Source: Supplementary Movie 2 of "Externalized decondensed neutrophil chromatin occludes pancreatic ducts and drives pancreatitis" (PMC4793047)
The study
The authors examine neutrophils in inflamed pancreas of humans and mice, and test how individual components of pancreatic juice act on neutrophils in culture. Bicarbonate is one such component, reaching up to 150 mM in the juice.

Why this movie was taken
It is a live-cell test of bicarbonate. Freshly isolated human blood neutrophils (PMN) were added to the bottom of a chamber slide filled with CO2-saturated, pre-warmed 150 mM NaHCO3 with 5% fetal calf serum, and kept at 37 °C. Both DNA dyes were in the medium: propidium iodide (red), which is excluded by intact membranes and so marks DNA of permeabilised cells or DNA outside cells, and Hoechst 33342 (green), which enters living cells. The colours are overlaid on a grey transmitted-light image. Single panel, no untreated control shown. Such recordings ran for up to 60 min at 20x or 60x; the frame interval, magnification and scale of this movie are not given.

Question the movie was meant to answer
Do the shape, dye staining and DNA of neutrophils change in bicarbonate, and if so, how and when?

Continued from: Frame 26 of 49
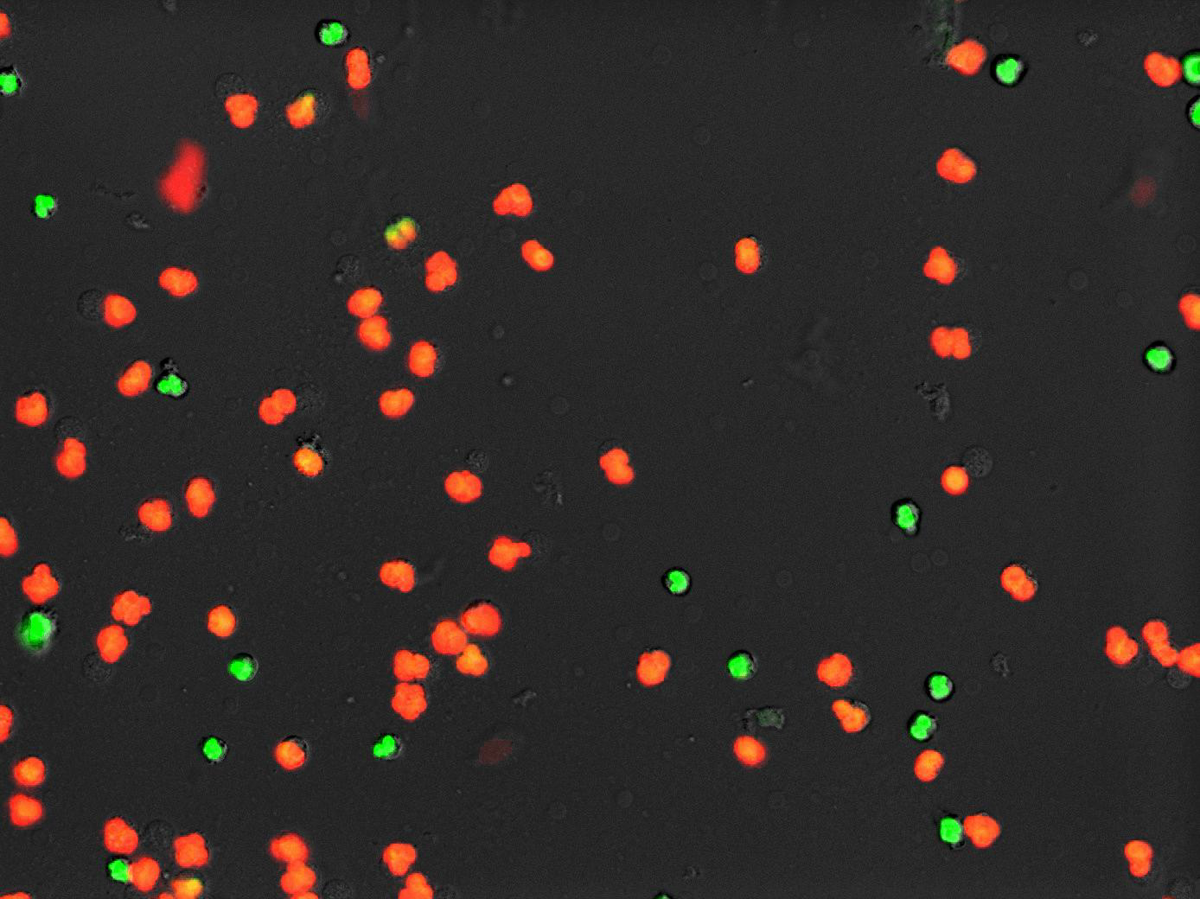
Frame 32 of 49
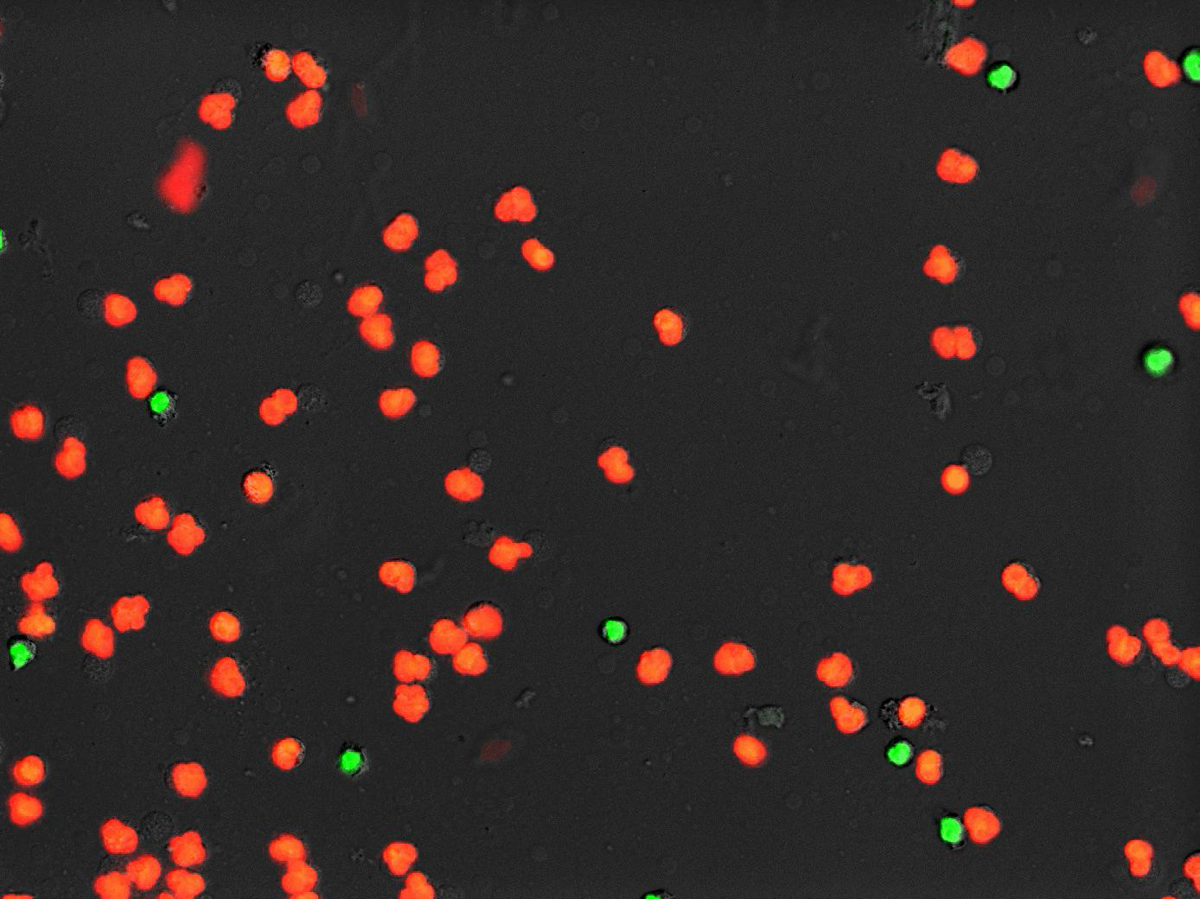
Lysis has reached the resistant minority: sealed neutrophils fall from about 20 to 11, eight by conversion in view and the rest by drifting out. Fewer cells breach per frame, as expected when few remain, so the stress need not be easing.

The hazy Hoechst body separates into two neutrophils, confirming overlap rather than DNA spreading. One soon takes up propidium, while the other stays sealed.

Smoothing is not an obligatory visible step: one neutrophil puts out rounded, bright knobs that come and go within a frame or two, becomes elongated, and is permeabilised by the next frame. The knobs look like blebs, where membrane probably balloons off a weakened cortex. Any rounding was brief, or its cytoskeleton was still active until failure. Another ruffled cell, touching a lysed one, lengthens and then shortens its projections without admitting propidium, so it is probably still remodelling actin.

Once breached, one compact nucleus fills within about a frame and becomes visibly larger and cloverleaf-shaped, fitting chromatin swelling with lobes retained. Another lies between clumps of granular remnants, probably residual cytoplasm. No strands appear, so this still resembles lysis more than NET spreading.

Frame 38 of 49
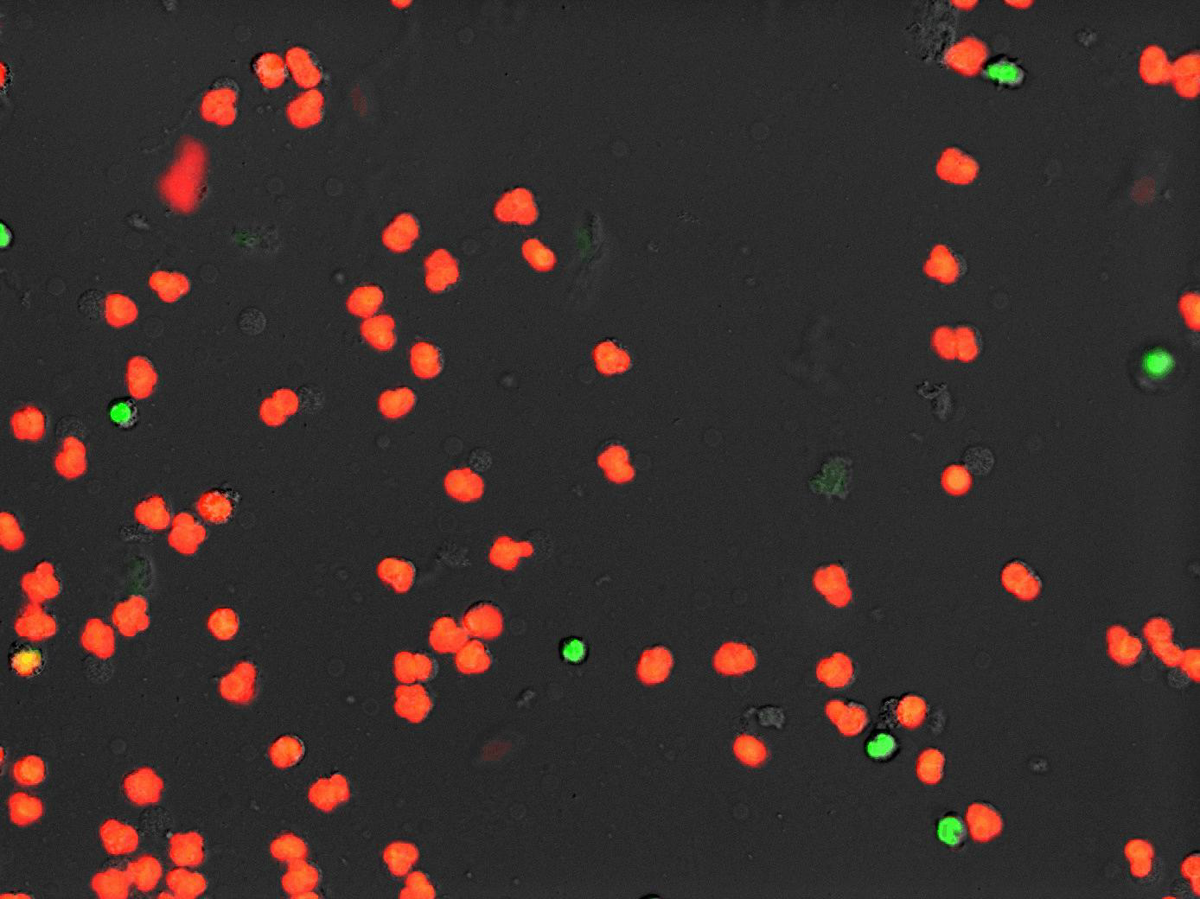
Lysis has nearly run its course: fully propidium-excluding neutrophils fall from 11 to seven, with two complete breaches, one under way and one cell lost at the edge of view. One resistant neutrophil passes through the steps about one frame apart. It sheds its ragged projections and becomes a pale, swollen sphere, takes up some propidium, then fills, exposing an enlarged but lobed nucleus. Another keeps its projections for several frames, rounds up, and only now admits propidium, with its cytoplasmic rim still present.

Survivors differ in state. One has a blurred Hoechst-stained nucleus, but its dark cell rim has blurred at the same time, so it has more likely lifted out of focus than begun to swell. Another, touching a lysed cell, elongates with a ragged surface while staying sealed, so its cytoskeleton is probably still active.

The exposed nuclei are still growing: nearly all have gained a little outline area over these six frames, about 5% on average, so chromatin keeps loosening slowly after lysis.

Several faint, feathery Hoechst-positive patches appear, and one drifts before nearly stopping, probably as it settles or sticks. Exposed DNA should bind propidium, so these look more like cell remnants than NETs, although sparse DNA remains possible.

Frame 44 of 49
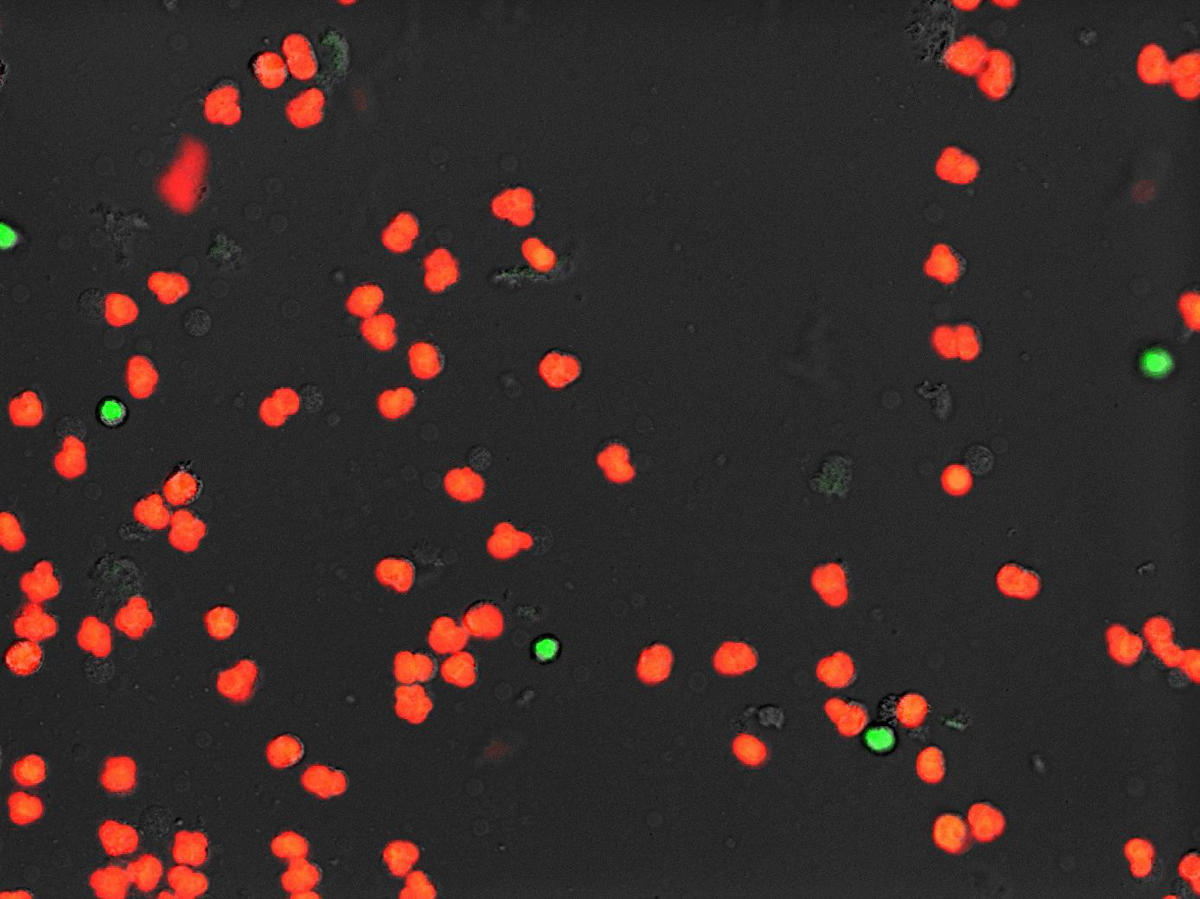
Lysis is reaching the last holdouts: fully propidium-excluding neutrophils fall from seven to five, both losses being breaches in view. The elongated neutrophil touching a lysed cell loses its ragged surface and becomes a smooth, pale oval in the same frame that it first admits propidium, then fills over about three frames. Smoothing and breach can thus come almost together. Its two nuclear lobes are visible as the dye enters and then enlarge, again suggesting that chromatin swells after the membrane fails. The other fills more slowly, over about five frames, probably through a smaller breach. It is the cell that spread on the glass early, so that spreading did not bring early lysis. The cell partly filled earlier is now complete.

The survivor with the blurred nucleus has stayed sealed. Another survivor has withdrawn its ragged projections and rounded up but still excludes propidium.

Feathery patches drift in, and one lodges beside a lysed nucleus. They remain without clear propidium, so are probably cell remnants. Nearly all exposed nuclei keep enlarging, again by about 5% in outline area, while most keep their lobes; they are swollen rather than compact. No NET strands are visible.

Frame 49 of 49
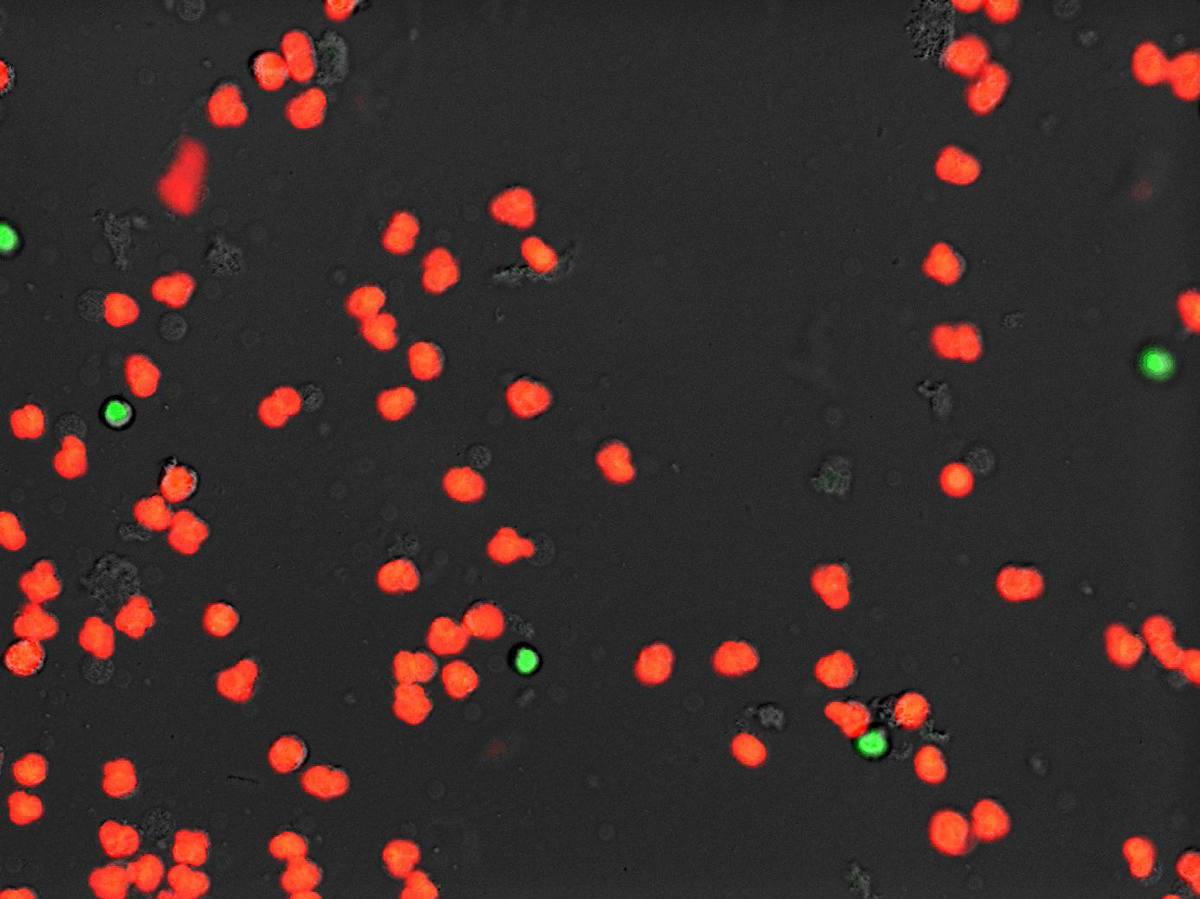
Lysis has paused: the same five neutrophils still exclude propidium, and none breaches over these five frames. With so few left this could be chance, but they may simply tolerate the stress longer. All five now look round, without clear projections, so their cytoskeleton has probably quietened, yet rounding alone has not led to rupture. The blurred survivor stays sealed and in place.

Change continues in the lysed cells. Nearly all exposed nuclei look larger, by about 8% in outline area, and several have shallower clefts between lobes. This continues the slow chromatin swelling, although edges also soften in these frames, so focus adds to it. One nucleus that still showed mixed dye becomes more uniformly propidium-stained and broader, so dye keeps equilibrating after the breach. Pale ghosts remain beside some nuclei, and a rounded ghost lies by itself, fitting nuclei that left their cell bodies whole. One lysed cell drifts downstream, so exposed contents do not always anchor a cell.

Several feathery patches lose their faint Hoechst signal without gaining propidium, which further favours remnants over DNA. The movie ends with near-complete permeabilisation and swollen, bounded nuclei, without visible NET strands, though faint ones would be hidden by the cut background. Without an untreated control, it cannot assign this to bicarbonate alone.

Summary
Blood neutrophils met 150 mM bicarbonate with sealed membranes and mobile cytoskeletons, and almost all became permeable. At frame 1 most were round or ruffled and excluded propidium; a few DNA-accessible bodies were already present. By frame 7 Hoechst had entered nearly all nuclei. Membrane failure spread from frame 13, with about 30 propidium-positive cells at frame 17, mid-50s at frame 22, about 20 sealed cells at frame 26 and five at frames 44 to 49. About 3% of sealed cells breached per frame around frames 8 to 12, 11% around frames 17 to 22, and fewer later. Clock times cannot be given because the frame interval is unknown.

Most cells withdrew their projections, became smooth, swollen spheres with the nucleus at one edge, then admitted propidium over one to several frames. The nucleus often moved out, leaving a pale ghost. A few cells kept granular cytoplasm and showed no sphere stage. The probable mechanism is ionic, osmotic or pH stress, or a death programme, that weakens the cortex and membrane. Exposed chromatin then swelled: nuclear outlines reached two to three times their former area within about two frames and kept growing slowly, mostly with lobes retained.

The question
The movie answers partly. Shape and dye staining clearly change: cells lose projections and become propidium-positive one by one, mainly between frames 13 and 38 (compare frames 1, 17, 22 and 38). DNA becomes accessible and nuclei enlarge, mostly after the membrane fails, though saturated staining exaggerates the factor. In NETosis driven by other stimuli, chromatin expands before rupture (PMC6138659). No DNA strands or spreading clouds form from individual cells, but the fluorescence background is cut to zero, so thin strands could be missed. The movie therefore shows lysis with nuclear extrusion and chromatin swelling, which could include arrested or early NET formation but does not establish it. Other work reports dose-dependent NET formation in bicarbonate, with cytosolic alkalinisation and raised calcium (PMC5145884). Without an untreated control, bicarbonate cannot here be separated from handling, light or dye toxicity, and the pathway remains unknown.

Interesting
1. The nucleus often ends up beside a pale ghost (frames 17, 22 and 49), and its outward part takes propidium first (frames 13 and 22). The cell may release it through a local rupture. The separation and one-sided staining are clear, the mechanism a guess. Labelling membrane, actin and lamin B, with actin or myosin inhibitors, would test it.

2. Neutrophils differ greatly in resistance: five stay sealed at frame 49, and one touches lysed material. Breaches do not cluster among neighbours beyond chance, so the limit seems set within each cell. Maturity, ion transport or membrane repair could explain this. The variation is certain, the cause unknown. Sorting cells by maturity markers and imaging intracellular pH and calcium would test it, alongside pH-matched and osmolarity-matched controls. An anion-transport blocker would test bicarbonate entry, since DIDS strongly reduced bicarbonate-induced NETs in other work (PMC5145884).

3. Lysed cells mostly stay put while sealed neighbours drift (frames 17 to 32), so exposed DNA, histones or membrane may stick to the glass. I am only weakly sure, because many had already slowed before they breached and some drifted on afterwards; attachment may come first. DNase, heparin to mask histones, or a non-adhesive coating, under controlled flow, would test it.

